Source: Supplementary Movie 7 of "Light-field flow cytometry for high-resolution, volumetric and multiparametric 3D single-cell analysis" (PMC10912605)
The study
The authors build an imaging flow cytometer that records cells moving through a microfluidic channel. A microlens array splits the light so that one camera frame holds several views of the same cells, from which a 3D volume can later be computed.

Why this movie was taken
It is part of the tests on mixed cell populations. Spleen cells from adult C57BL/6J mice were stained with wheat germ agglutinin (membrane label, shown in cyan), fixed with paraformaldehyde and introduced into the flow at about 600 cells per second. No drug or genetic treatment is described. The frames are labelled 'Light field': they are camera views, not reconstructed 3D volumes. Each frame contains three elemental images, two above and one below, so one cell can appear up to three times, once per view; these are not separate cells. Images were acquired at 200 frames per second with brief pulsed illumination. The printed clock runs from 0.000 to 0.070 s; some frames in the file are repeats. Scale bar 10 µm. Whether these frames were denoised is not stated.

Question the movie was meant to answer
What do membrane-labelled spleen cells look like in the light-field views as they flow past, and how do they differ from one another?

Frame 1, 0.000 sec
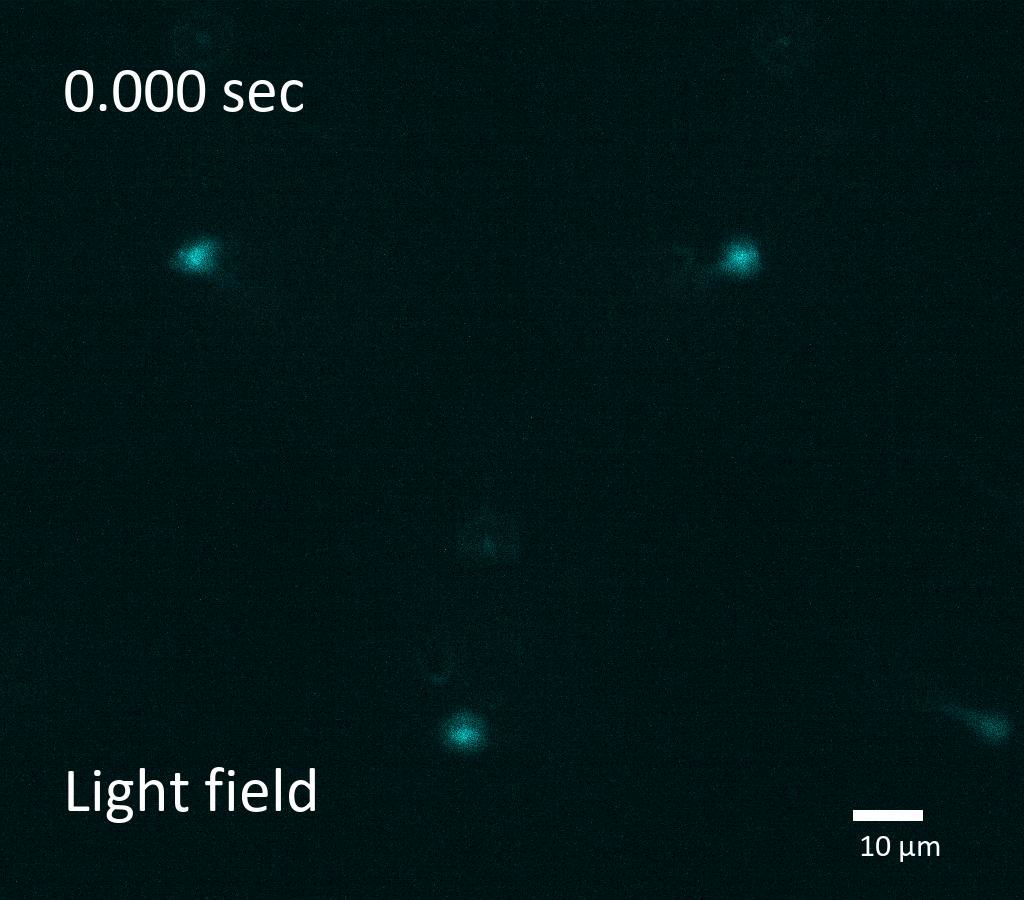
The spleen filters blood and houses immune cells: mostly small B and T lymphocytes, with fewer macrophages, dendritic cells, granulocytes and red-cell-lineage cells. Dispersed from that tissue, the cells here travel through a channel. Wheat germ agglutinin binds sialic acid and N-acetylglucosamine on their surface glycoproteins and glycolipids, so its signal reports how much accessible sugar coat each cell carries and where. Paraformaldehyde has crosslinked the proteins, so the cells cannot crawl, divide or signal; any movement will be carriage by the flow. The test is whether size, label strength and label pattern reveal differences within this mixed population.

Three bodies are in view. One is compact and strongly labelled, about 5-6 µm across, a size that fits a small lymphocyte but does not identify one. Its signal peaks in the middle and has no rim; mild defocus could fill in a surface coat this way, so it says little about where the sugars lie. The second is much fainter, a wide halo around a bright point, and its views are spaced about 5 µm wider. Beads of 4 µm or less in the study's bead recording make similar haloes at such spacings, so the ring is probably defocus and the body could be smaller than a cell. The third shows only as faint arcs near the bright cell at a narrower spacing, so it lies at yet another depth. The tapered smear lies one view-spacing from the bright cell's lower view, so it is probably a distorted extra copy rather than an elongated cell.

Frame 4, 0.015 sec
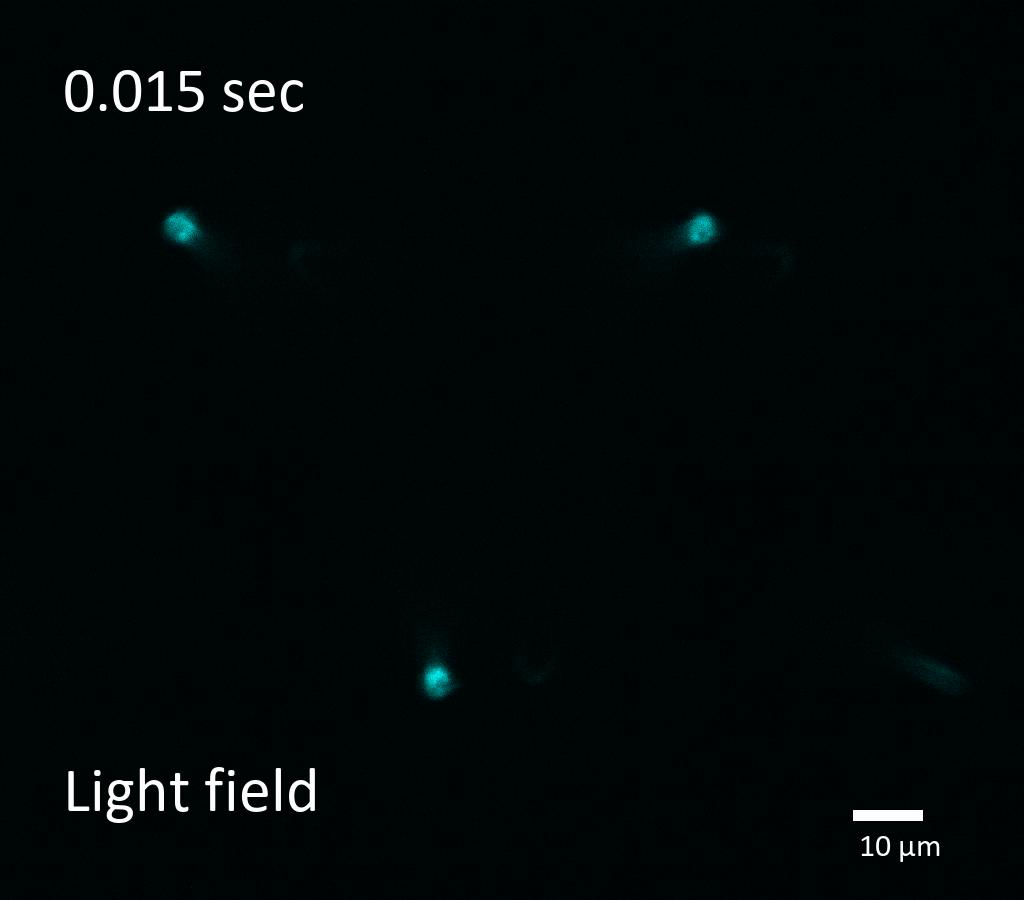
The flow has carried the first cells out and delivered a different one. The field is empty of cells at 0.005 and 0.010 s, then a new cell appears in all three views. At a nominal 600 cells per second, about nine would pass in 15 ms, so most probably cross between light pulses.

This cell is rounder and has a clearer outline, about 4.5-5.5 µm across. That is close to the first cell's size once the first one's blur is allowed for, and still compatible with a small lymphocyte, though a red-lineage cell is possible. Its wheat germ agglutinin signal is patchy, with brighter parts near the edge, as expected if the lectin coats an uneven, folded surface. Its views are spaced about 4 µm closer than the first cell's, so it lies at another depth and better focus may explain the sharper detail. The darker background suggests rescaled display, so label amounts cannot be compared.

The faint tails point inward in different directions, so they are optical rather than membrane protrusions. The edge smear recurs with this cell, supporting the earlier reading. Dim arcs beside each view have a narrower spacing and are probably a second, defocused body, which need not be a whole cell.

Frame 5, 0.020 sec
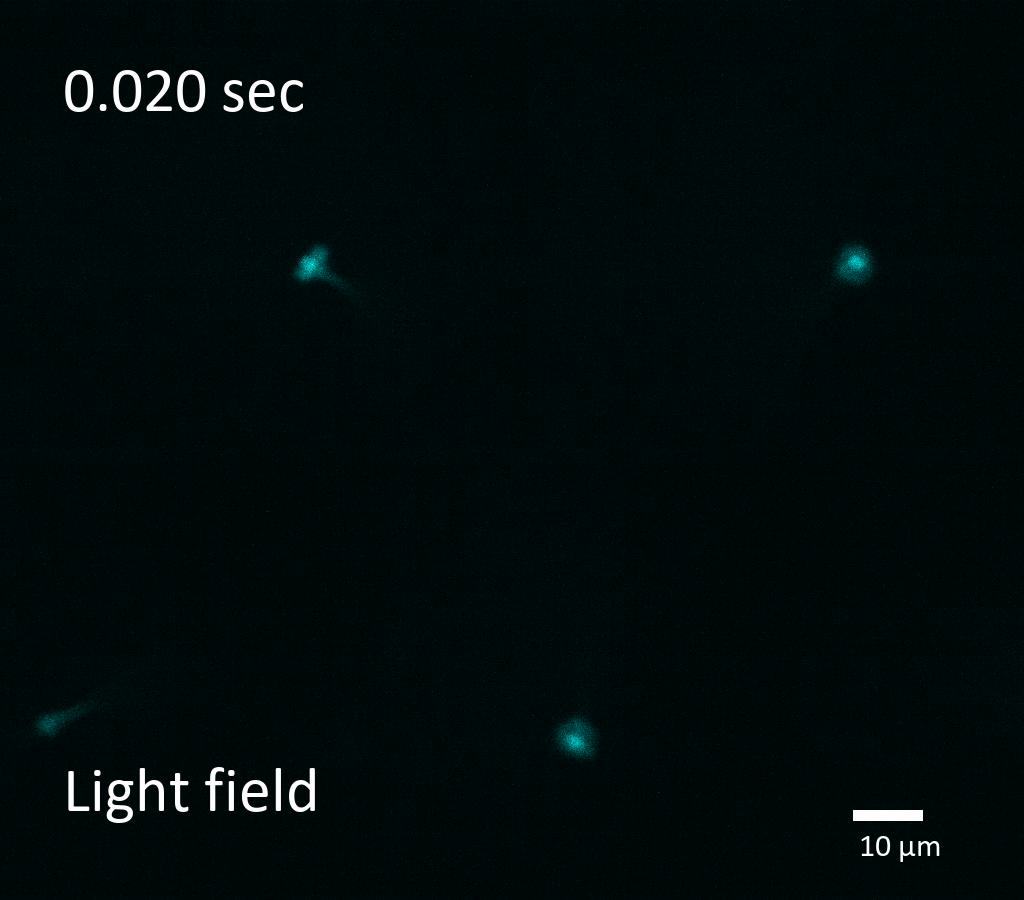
The flow has most likely replaced the previous cell with another, since cells cleared the field within one 5 ms frame earlier. The faint arcs are gone too, as expected if they came from a passing body. The new cell is about 5 µm across, so a small lymphocyte still fits, but its type remains open. Its views are spaced about 4 µm wider, which puts it at another depth, close to that of the first bright cell.

This cell's wheat germ agglutinin signal has a bright core within a dimmer surround, off-centre in the lower view. Depth is probably a large part of that pattern: in the study's bead recording, solid beads at slightly wider view spacings also show a core with a faint, lobed surround. A membrane fold, a dense glycoprotein patch or lectin taken up before fixation could add to it, but the core alone is not good evidence for any of them. The upper-left view looks lobed and tailed while the other two are rounded, and beads do the same, so that shape is probably optical rather than a protrusion.

The smear is now on the opposite side, again about one view-spacing from the lower view. That strengthens its reading as a distorted extra copy of the same cell.

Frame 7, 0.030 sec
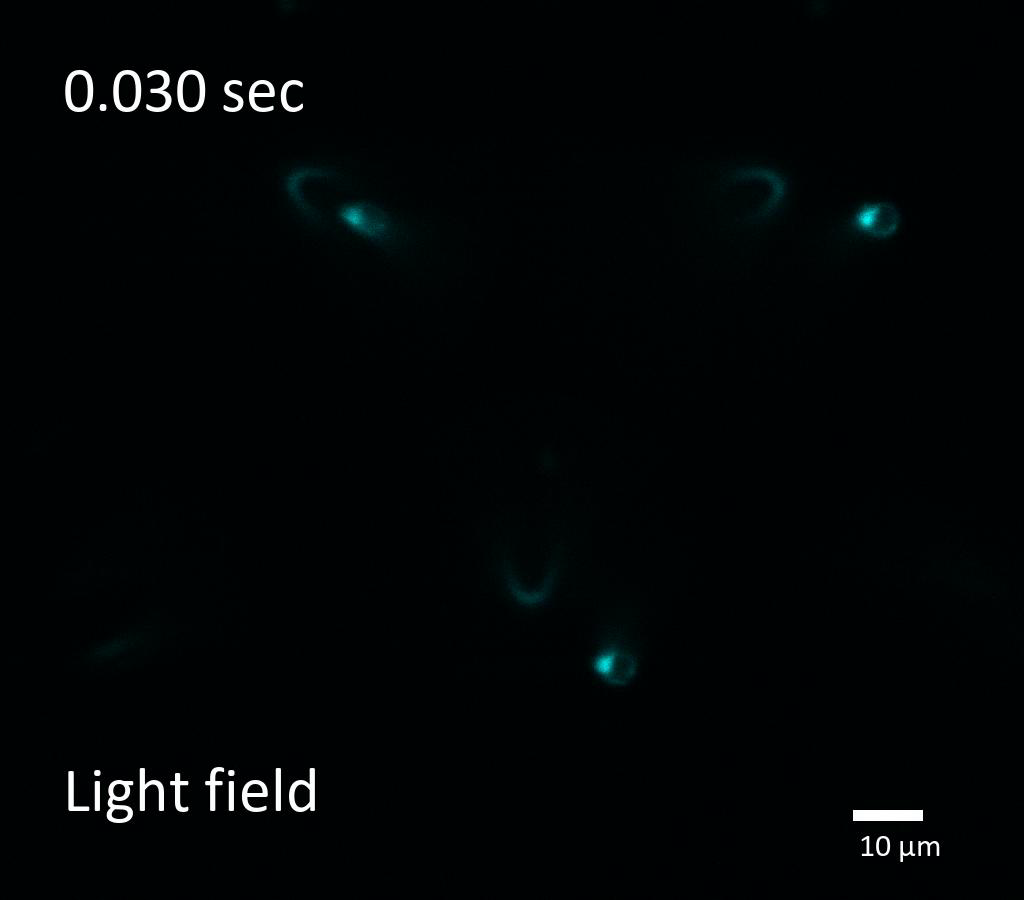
The flow has brought in a cell with its wheat germ agglutinin signal gathered at one pole, the clearest surface organisation so far. About 6 µm across, it shows a thin labelled rim around a dark interior, with a bright cap on the same side in both undistorted views. That agreement makes the cap real and places it at the cell's edge. The cap is 2-2.5 µm across and several times brighter than the rim. An attached platelet or cell fragment of that size would look like this. Alternatively, the lectin, which binds several sugars at once, may have pulled surface glycoproteins together before fixation. A former trailing end is also possible: in polarised T cells the sugar-rich proteins CD43, CD44 and PSGL-1 gather in the rear uropod [PMC8541244]. Labelled Golgi could look similar. The size fits a small lymphocyte, but polarity alone does not identify one.

At 0.025 s a spot only about 2 µm across passed. Its view spacing nearly matches this cell's, so defocus is unlikely to explain the difference; a platelet or cell fragment is plausible. A fainter halo with a central point passed with it, probably a defocused body.

Three faint arcs accompany the capped cell. They open inward at a narrower spacing, supporting a second, defocused body rather than a crescent-shaped one.

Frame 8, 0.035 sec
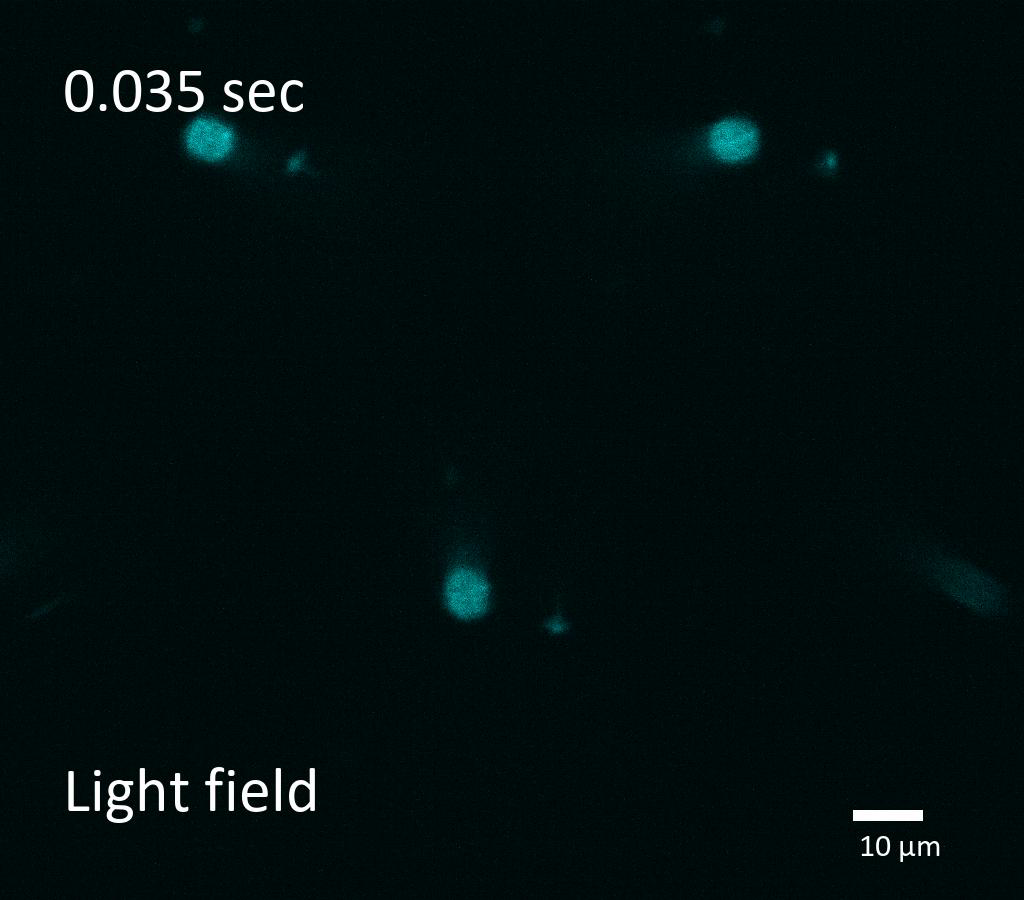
The flow has replaced the capped cell with a broader one whose wheat germ agglutinin signal is spread almost evenly. This cell is about 6-7 µm across, with no cap or clear rim in any of its three views. Defocus is a weak explanation, because the capped cell's rim was resolved at nearly the same view spacing and a small body beside this cell stays compact. The filled disc may therefore include internal label: a cell with a leaky membrane could admit lectin to internal glycoproteins, including the nuclear pores that wheat germ agglutinin binds [PMC5710917]. An even coat is not excluded, since a labelled shell this small, blurred by about a micrometre, has almost the same flat profile. The fine grain is probably noise in a display-boosted frame, not surface patches. Size still fits a lymphocyte but leaves its type open.

About 14 µm from this cell travels a separate body 2-3 µm across, at a matching view spacing. A third, much fainter one of similar size passes farther off, also at nearly the same depth. Like the spot at 0.025 s, these could be platelets or fragments shed during tissue dispersal; nothing visible links them to the cell.

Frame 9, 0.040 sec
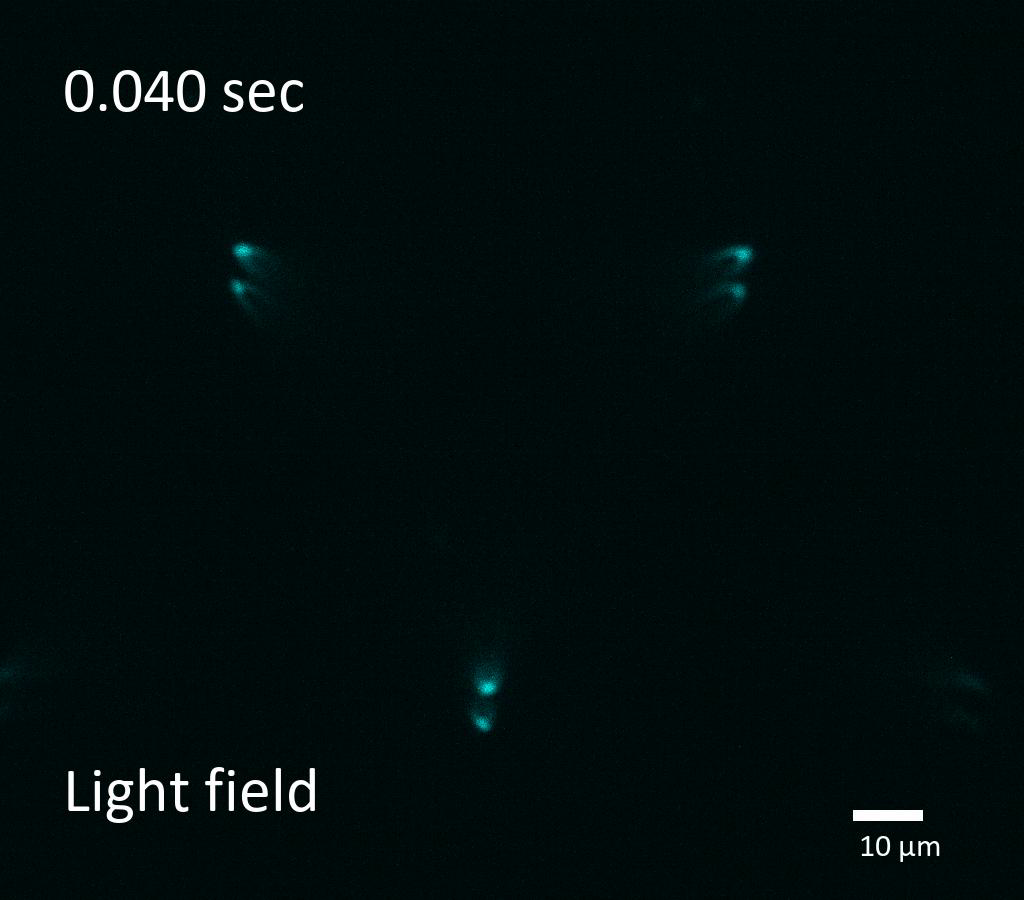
The flow has replaced the broad cell and its small companion with two compact, wheat germ agglutinin-labelled bodies, each about 2 µm across and 5 µm apart. Their separation and orientation match in all three views, and their view spacings are nearly equal, so this is a real pair at similar depth.

Each body is too small for an intact lymphocyte but could be a platelet or a membrane fragment, perhaps shed by a dying cell. Alternatively, they could be two sugar-rich patches on one otherwise dim cell, since 5 µm is within a lymphocyte's width. No rim joins them, though, and the faint haze between them in the lower view is explained by the lower body's tail. One frame cannot show whether they are attached or simply travelling close together.

The V-shaped tails open inward in each view, as the earlier arcs did, so they are probably optical rather than membrane extensions. The edge smear is now doubled too, further supporting its reading as an extra copy.

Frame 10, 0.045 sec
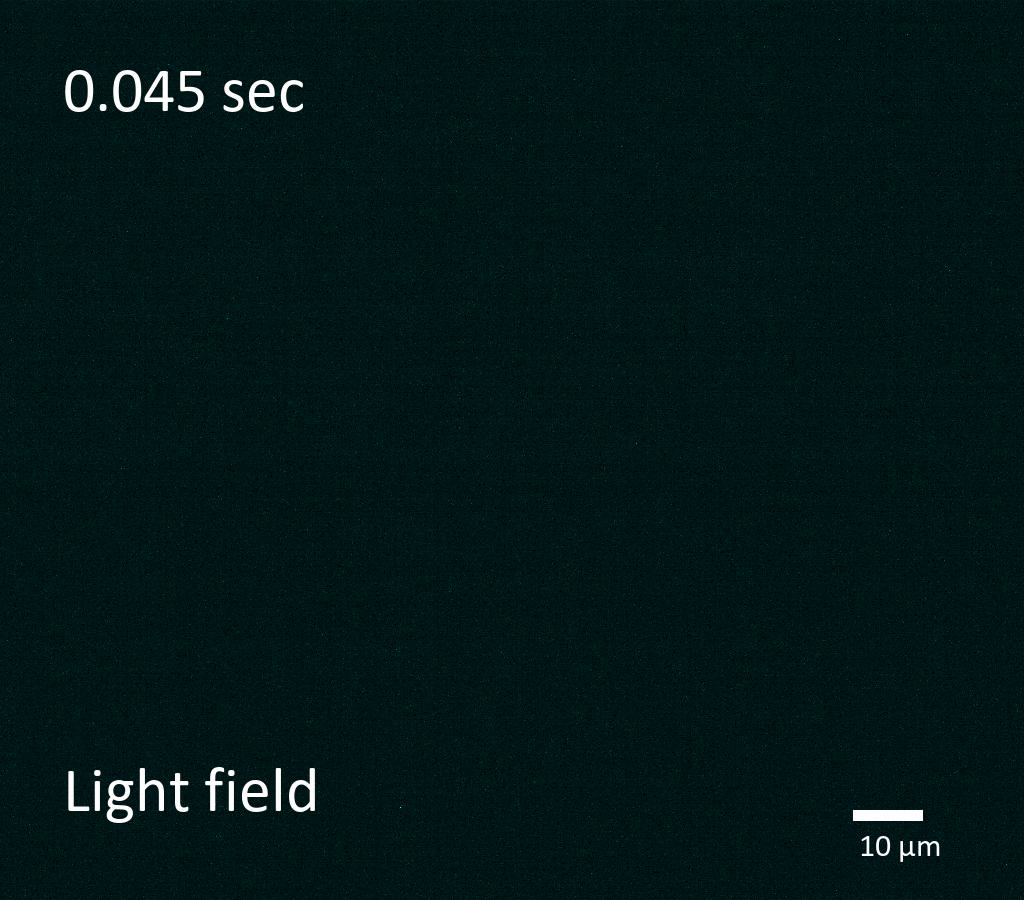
The flow has carried the two small bodies away, and no wheat germ agglutinin-labelled cell has replaced them in any view. Both left within 5 ms, which fits either an attached pair or two neighbours sharing the same stream, so their relationship stays open. Crosslinked cells cannot move themselves, so carriage explains the loss. Bleaching is unlikely under such brief pulses.

An empty field does not mean the flow has stopped: at the nominal rate about three cells would pass per 5 ms, and this pulse probably fell in a gap between them. A cell with very little accessible sugar, or one far out of focus, could also go undetected.

No labelled residue remains, so nothing bright has stuck to the channel wall here. The tails and edge smears vanished with the bodies, as expected if they were light from them. The slightly lifted, grainy background is probably display rescaling rather than lectin released into the fluid.

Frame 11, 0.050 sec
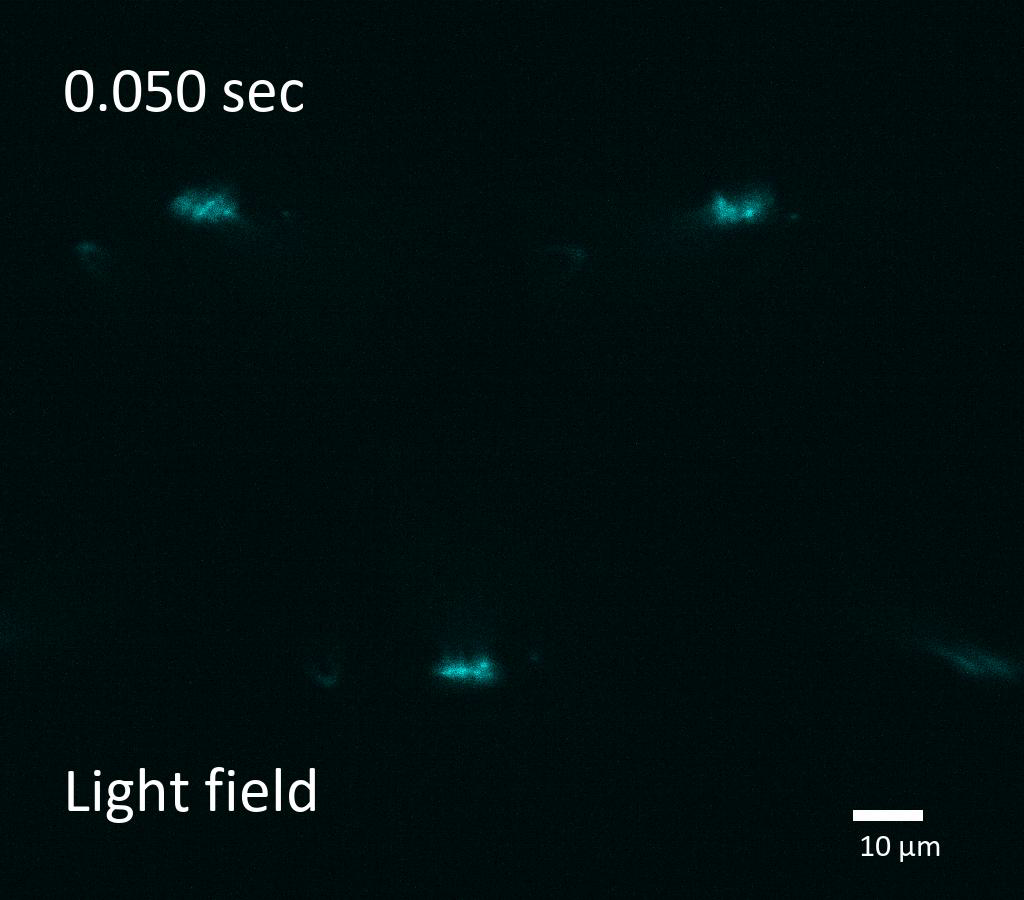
The flow has ended the gap by delivering an elongated body, the first whose length looks real. It is about 9 µm long and 4-5 µm wide, stretched the same way in all three views. Earlier cells looked round under the same pulses, so motion blur is unlikely. Its wheat germ agglutinin signal is knotted and uneven, without a smooth rim around a dark interior. That fits two or three small cells or fragments stuck together, perhaps because the lectin is multivalent and can bridge neighbouring sugar coats, or because dissociation was incomplete. A single misshapen or torn cell, its shape locked in by fixation, is equally possible; the knots do not mark a clear boundary between partners.

A speck about 1 µm across appears in every view, but its closer view spacing puts it at another depth, so it is probably unattached debris. The faint arcs have an even narrower spacing, fitting a third, defocused body, possibly a small particle rather than a cell.

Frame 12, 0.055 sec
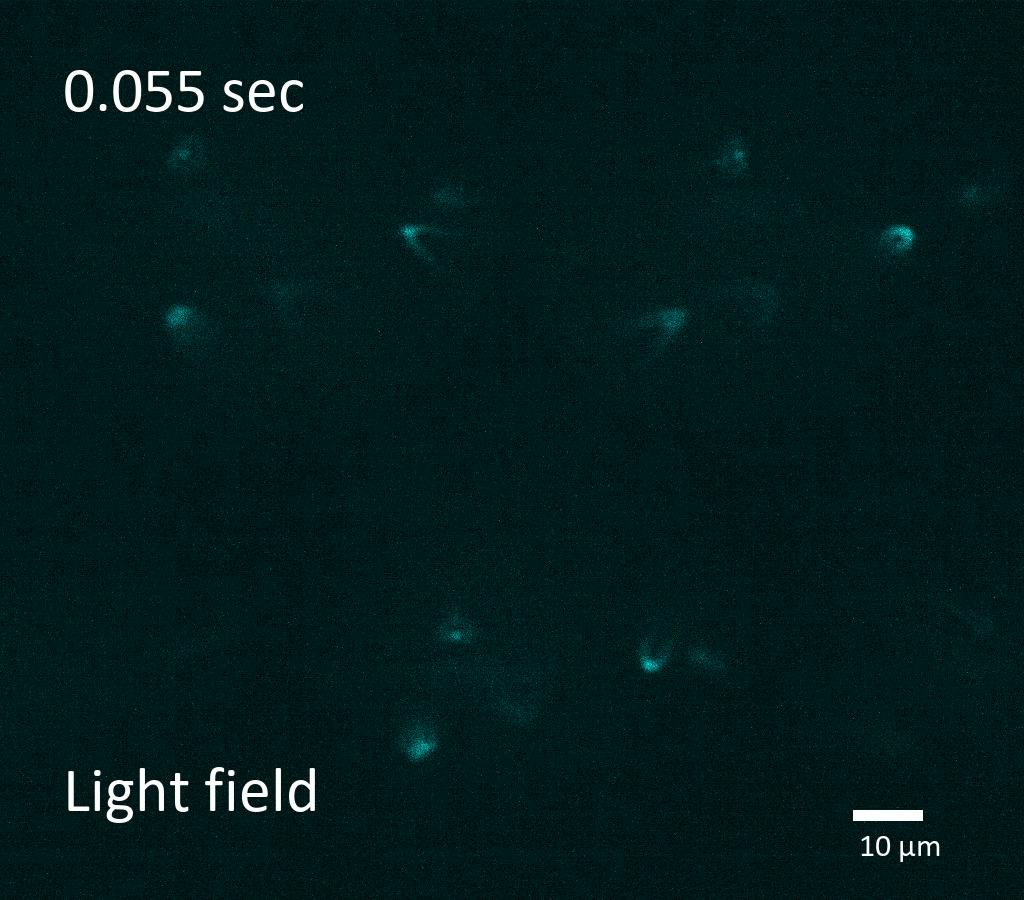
The flow has carried away the elongated body and delivered its most crowded group so far: at least five faint, wheat germ agglutinin-labelled bodies, each with a counterpart in all three views. They lie many micrometres apart and have several view spacings, so they are spread across the channel and over different depths rather than joined in one clump. Random arrivals could bunch this way, although cell debris travelling with the cells could add to the number. Nothing shows that the elongated body broke up.

The clearest bodies look about 4-5 µm across, which could fit small lymphocytes, red-lineage cells or fragments. One resembles a ring with a dark centre in the upper-right view, but the same body becomes a V or U in the other two, so the ring is not good evidence of a disc-shaped red cell. Its narrow spacing, like that of earlier arcs, supports defocus as their cause. Depth therefore limits any comparison of their surface sugars.

